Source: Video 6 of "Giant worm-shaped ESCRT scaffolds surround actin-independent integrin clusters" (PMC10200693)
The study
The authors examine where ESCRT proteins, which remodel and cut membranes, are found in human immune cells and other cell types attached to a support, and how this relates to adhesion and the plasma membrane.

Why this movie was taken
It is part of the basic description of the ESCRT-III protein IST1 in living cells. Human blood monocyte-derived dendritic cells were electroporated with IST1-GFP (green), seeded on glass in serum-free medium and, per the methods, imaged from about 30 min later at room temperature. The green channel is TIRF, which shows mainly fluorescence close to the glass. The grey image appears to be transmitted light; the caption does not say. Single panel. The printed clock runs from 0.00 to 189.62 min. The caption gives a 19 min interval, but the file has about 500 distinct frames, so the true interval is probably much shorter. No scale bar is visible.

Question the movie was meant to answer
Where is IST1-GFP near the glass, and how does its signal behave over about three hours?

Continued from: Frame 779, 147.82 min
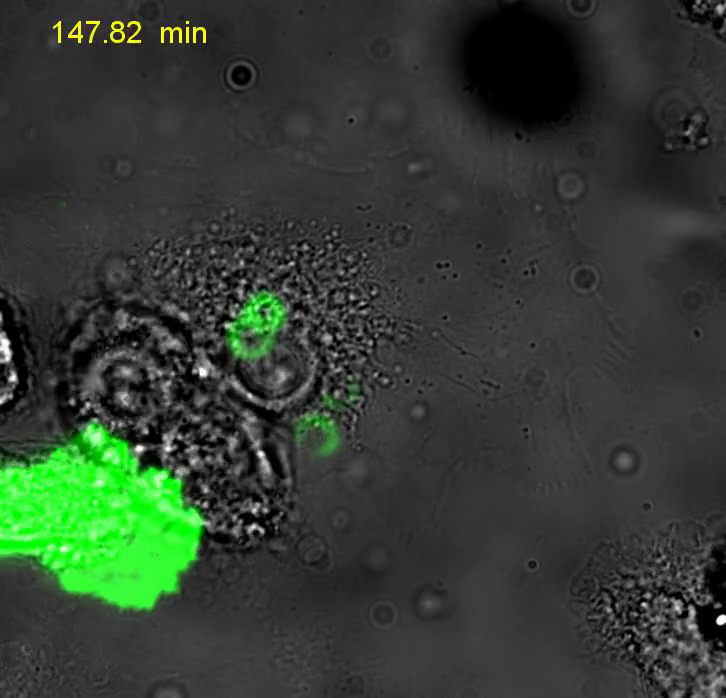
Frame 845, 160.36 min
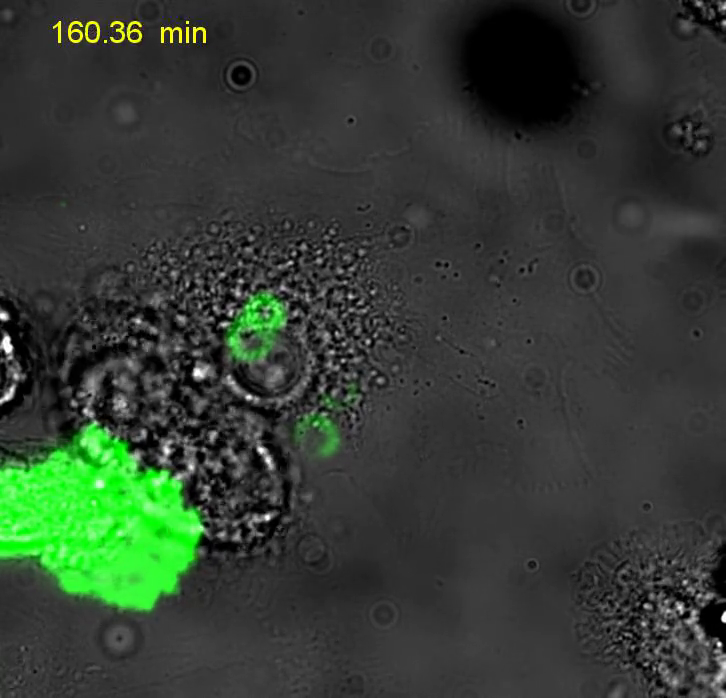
The unlabelled dendritic cell continues to relax at its former rear, while its front lobe becomes a smoother, rounder bulge. At the rear, the layered dark contours hold until about 152 min, then break up. By 160 min granular cytoplasm reaches a low-contrast edge there, and the nucleus is harder to make out. This fits further flattening, with organelles spreading around the nucleus, though a small focus change could contribute. At the front, a continuous bright and dark rim forms around the tip from about 156 min, so the renewed adhesion I suggested there has not produced a spreading veil. Cortical tension probably still differs between the two ends, and the cell does not migrate.

The IST1-GFP structures remain in place and unchanged: the pair is hollow, the lowest patch a crescent, with steady signal. IST1 near the glass therefore persists mainly as rims, although the flat cell around them has kept gaining contrast as it probably thickens. The expressing cell keeps its footprint, but a few fixed dim spots become clearer in its thin lobe, probably through local lifting or IST1 redistribution. Those right beside the unlabelled cell are harder to judge, because that cell lies over them.

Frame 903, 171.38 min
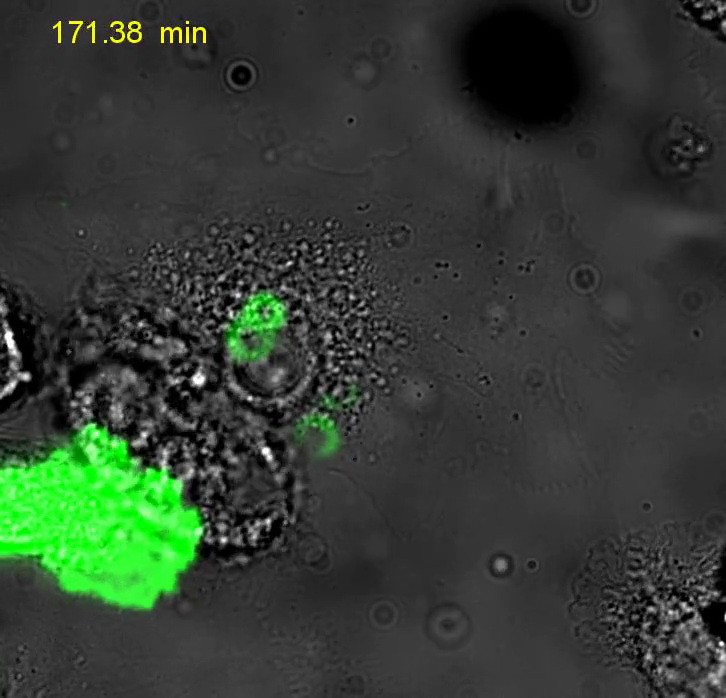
The unlabelled dendritic cell is redistributing organelles inside its front lobe. From about 164 min a smooth, granule-poor area opens in the middle of the lobe, and by 168 min coarse granules are crowded beyond it against the tip. Organelles are probably being carried or squeezed outward around a swelling vacuole or clear cytoplasm. A second nucleus is less likely but cannot be excluded, since the oval at the former rear remains. The tip's smooth rim roughens and low, faint projections spread just outside it, so cortical tension there has probably eased again. Near the former rear, granules gather into coarser strands above the nucleus.

The IST1-GFP rings show no clear change: the bright pair stays hollow and the lowest a crescent, so they outlast another reshaping next door. In the expressing cell the fixed dim spots in the thin lobe grow larger and darker while its footprint holds. They are local while the nearby patches keep their signal, so bleaching alone is unlikely; parts of the lobe are probably lifting from the glass or thinning, perhaps under the load of the neighbour leaning over it.

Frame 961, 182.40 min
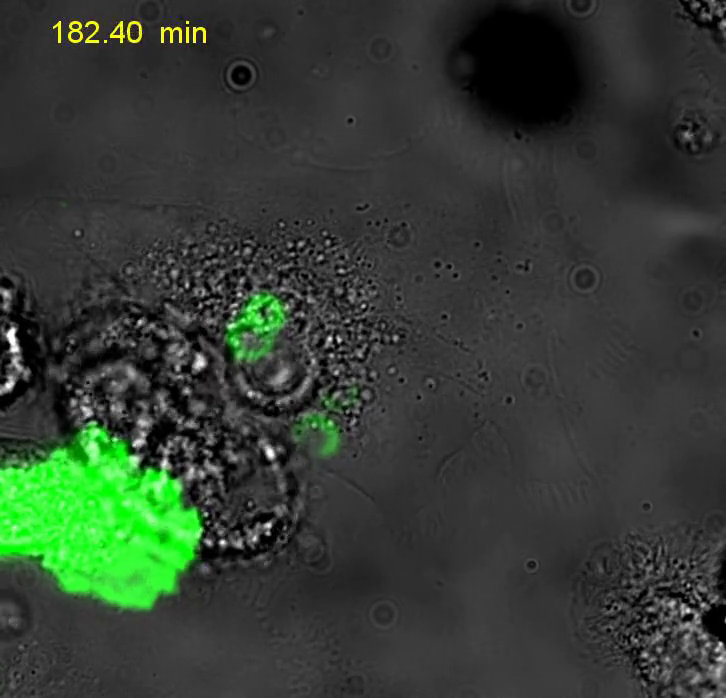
The unlabelled dendritic cell keeps its former rear spread while its internal layers become clearer. From about 177 min that end shows layered contours, and by 182 min a rounded, dark arc surrounds the probable nucleus. A fainter outer edge lies well beyond the arc and does not draw in, so the arc is probably the nuclear boundary or a raised shoulder over it, not renewed contraction of the whole end. Along the side facing the flat cell, granules draw inward and leave a smoother band, perhaps organelle-poor cortex or overlapping membrane. The smooth area in the front lobe lasts throughout, with granules still crowded against the tip, which favours a lasting vacuole-like compartment over a passing flow of clear cytoplasm. The cell does not migrate.

The IST1-GFP rings keep their sites. The bright pair looks more speckled late in the interval, but its rings keep their form and nearly all their signal; the flat cell's coarse granules overlie them, and faint lines on the glass stand out more at the same time, so a slight focus change probably adds to the effect. The expressing cell keeps its footprint, and the dim spots in its thin lobe persist.

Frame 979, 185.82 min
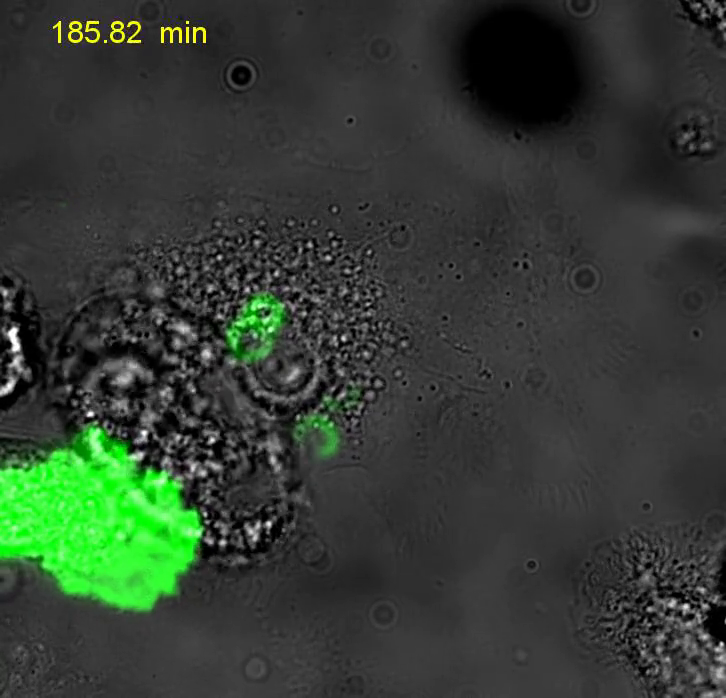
The unlabelled dendritic cell is separating a granule-poor outer zone from its central body at the former rear. The thin, curved outer edge becomes distinct there by about 184 min, enclosing smooth cytoplasm, while the thick dark arc around the probable nucleus stays further inside. This supports reading the arc as the nuclear boundary or a raised perinuclear shoulder. Actin-rich cortex excluding organelles, or a shallow bleb-like bulge, could explain the clear zone.

In the front lobe, granules encroach on the smooth area, which looks smaller and less sharply bounded by 185.8 min. Organelles moving over a vacuole or partial collapse of it are both possible; a small focus change may contribute, because faint lines on the glass alter too.

The IST1-GFP rims keep their sites and hollow pattern, and the expressing cell keeps its footprint, so neither visibly follows the neighbour's internal rearrangement. The bright pair begins to dim steadily after more than an hour of nearly level signal. Coming together with the altered focus, this is more likely an imaging change than IST1 leaving.

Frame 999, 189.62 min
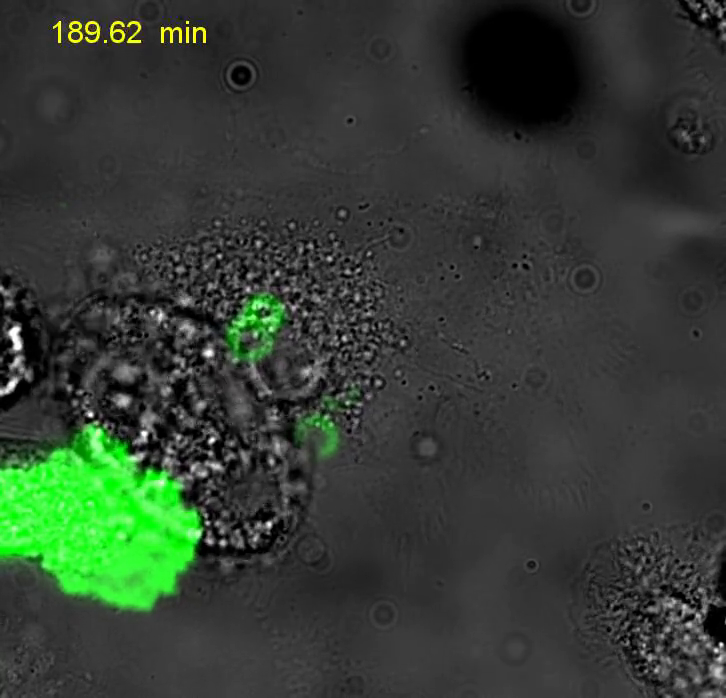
The unlabelled dendritic cell partly refills the granule-poor zone at its former rear, so that zone was probably a brief bulge or flow of clear cytoplasm rather than a lasting actin-rich cortex. Mottled, granular material appears in it from about 188 min and lies close under a darker outer rim by the end, while the arc around the probable nucleus fades and its two nucleolus-like bodies stay visible. The rim sharpens mainly in the last 23 seconds, when the flat cell's nucleus also loses contrast, so a small focus change may contribute. The front lobe keeps its smooth area, weakening the idea that a vacuole there was collapsing.

The IST1-GFP rims end the movie where they began, with the bright pair hollow, the lowest patch a crescent and the faintest a weak arc. The pair, the faintest and, less strongly, the lowest patch dim together in these last minutes, which fits the focus change better than IST1 leaving every patch at once. IST1 near the glass thus persists at fixed sites for about three hours. It was ring-like from the start; the patches became more hollow or opened mainly in the first hour and then held, independently of the neighbour's reshaping and of the thickening of the flat cell around them. Without membrane or adhesion markers, the movie cannot say whether these sites are compartments, contacts or shed fragments.

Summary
Dendritic cells adhere to glass and reshape through the balance between adhesion and cortical actomyosin. IST1-GFP fills the near-saturated underside of one expressing cell, which keeps its footprint throughout, and marks four ring-like patches at a very spread, grainy cell. The patches keep their sites from 0 to 189.62 min, apart from stage shifts. They are remodelled mainly in the first 67 min: the faintest ring loses about a third of its signal and opens into an arc, the lowest opens on one side, and the bright pair hollows further while keeping its brightness. From about 68 to 182 min their signal is nearly level. Meanwhile the spread cell ruffles until about 24 to 28 min, then draws in and coarsens; its probable nucleus, at first a broad oval above the faintest ring, withdraws from over it and is compact and round by about 131 min. The unlabelled neighbour loses its tapered, fibre-tethered end at about 115–121 min, rounds up most strongly at about 132–134 min, leaning over the expressing cell's thin margin, and relaxes by about 148 min. A smooth area opens in its front lobe from about 164 min. It does not crawl away. The patches follow none of these movements.

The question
The movie answers partly. Near the glass, IST1-GFP lies in one cell's broad adherent underside and in discrete rings. The frames at 0.00 and 67.26 min show the rings hollowing and opening; those at 130.72, 160.36 and 189.62 min show them persisting. They behave as fixed, long-lived structures that change early and then hold. Bleaching is not the main cause of the early loss, because neighbouring patches lose signal unequally. A step dimming of the pair at 67.64 min coincides with the stage shift, and the fall after about 182 min with a focus change. Fine pattern in the bright cell is hidden by saturation. Without membrane or adhesion markers, the movie cannot show what the rims surround, how fast IST1 exchanges, or whether local dimming is loss or lifting.

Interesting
IST1 persists as rims around dark cores for about three hours. It could border a stable adhesive contact or coat a compartment. In a companion movie, IST1 patches likewise stay put while the cell around them blebs. I am confident of the persistence, but not the cause. Integrin, actin and membrane markers with TIRF, plus FRAP for exchange and interference reflection for closeness to the glass, would distinguish these.

The faintest ring stays on the glass while the nucleus above it withdraws, and it is the ring that loses most signal, over roughly the period when the cell body draws in. Thickening of the cell may lift the membrane there or release IST1. I am confident that the ring stays, less so of the link. A nuclear marker, confocal stacks and gentle inhibition of myosin would test it.

The spread cell shows bright patches without obvious diffuse IST1-GFP. Most of a small IST1 pool might be recruited there, or an expressing cell might have shed the patches. I am unsure, because TIRF excludes deeper cytosol and display contrast hides weak signal. A cytosolic marker and filming from first attachment would test this.

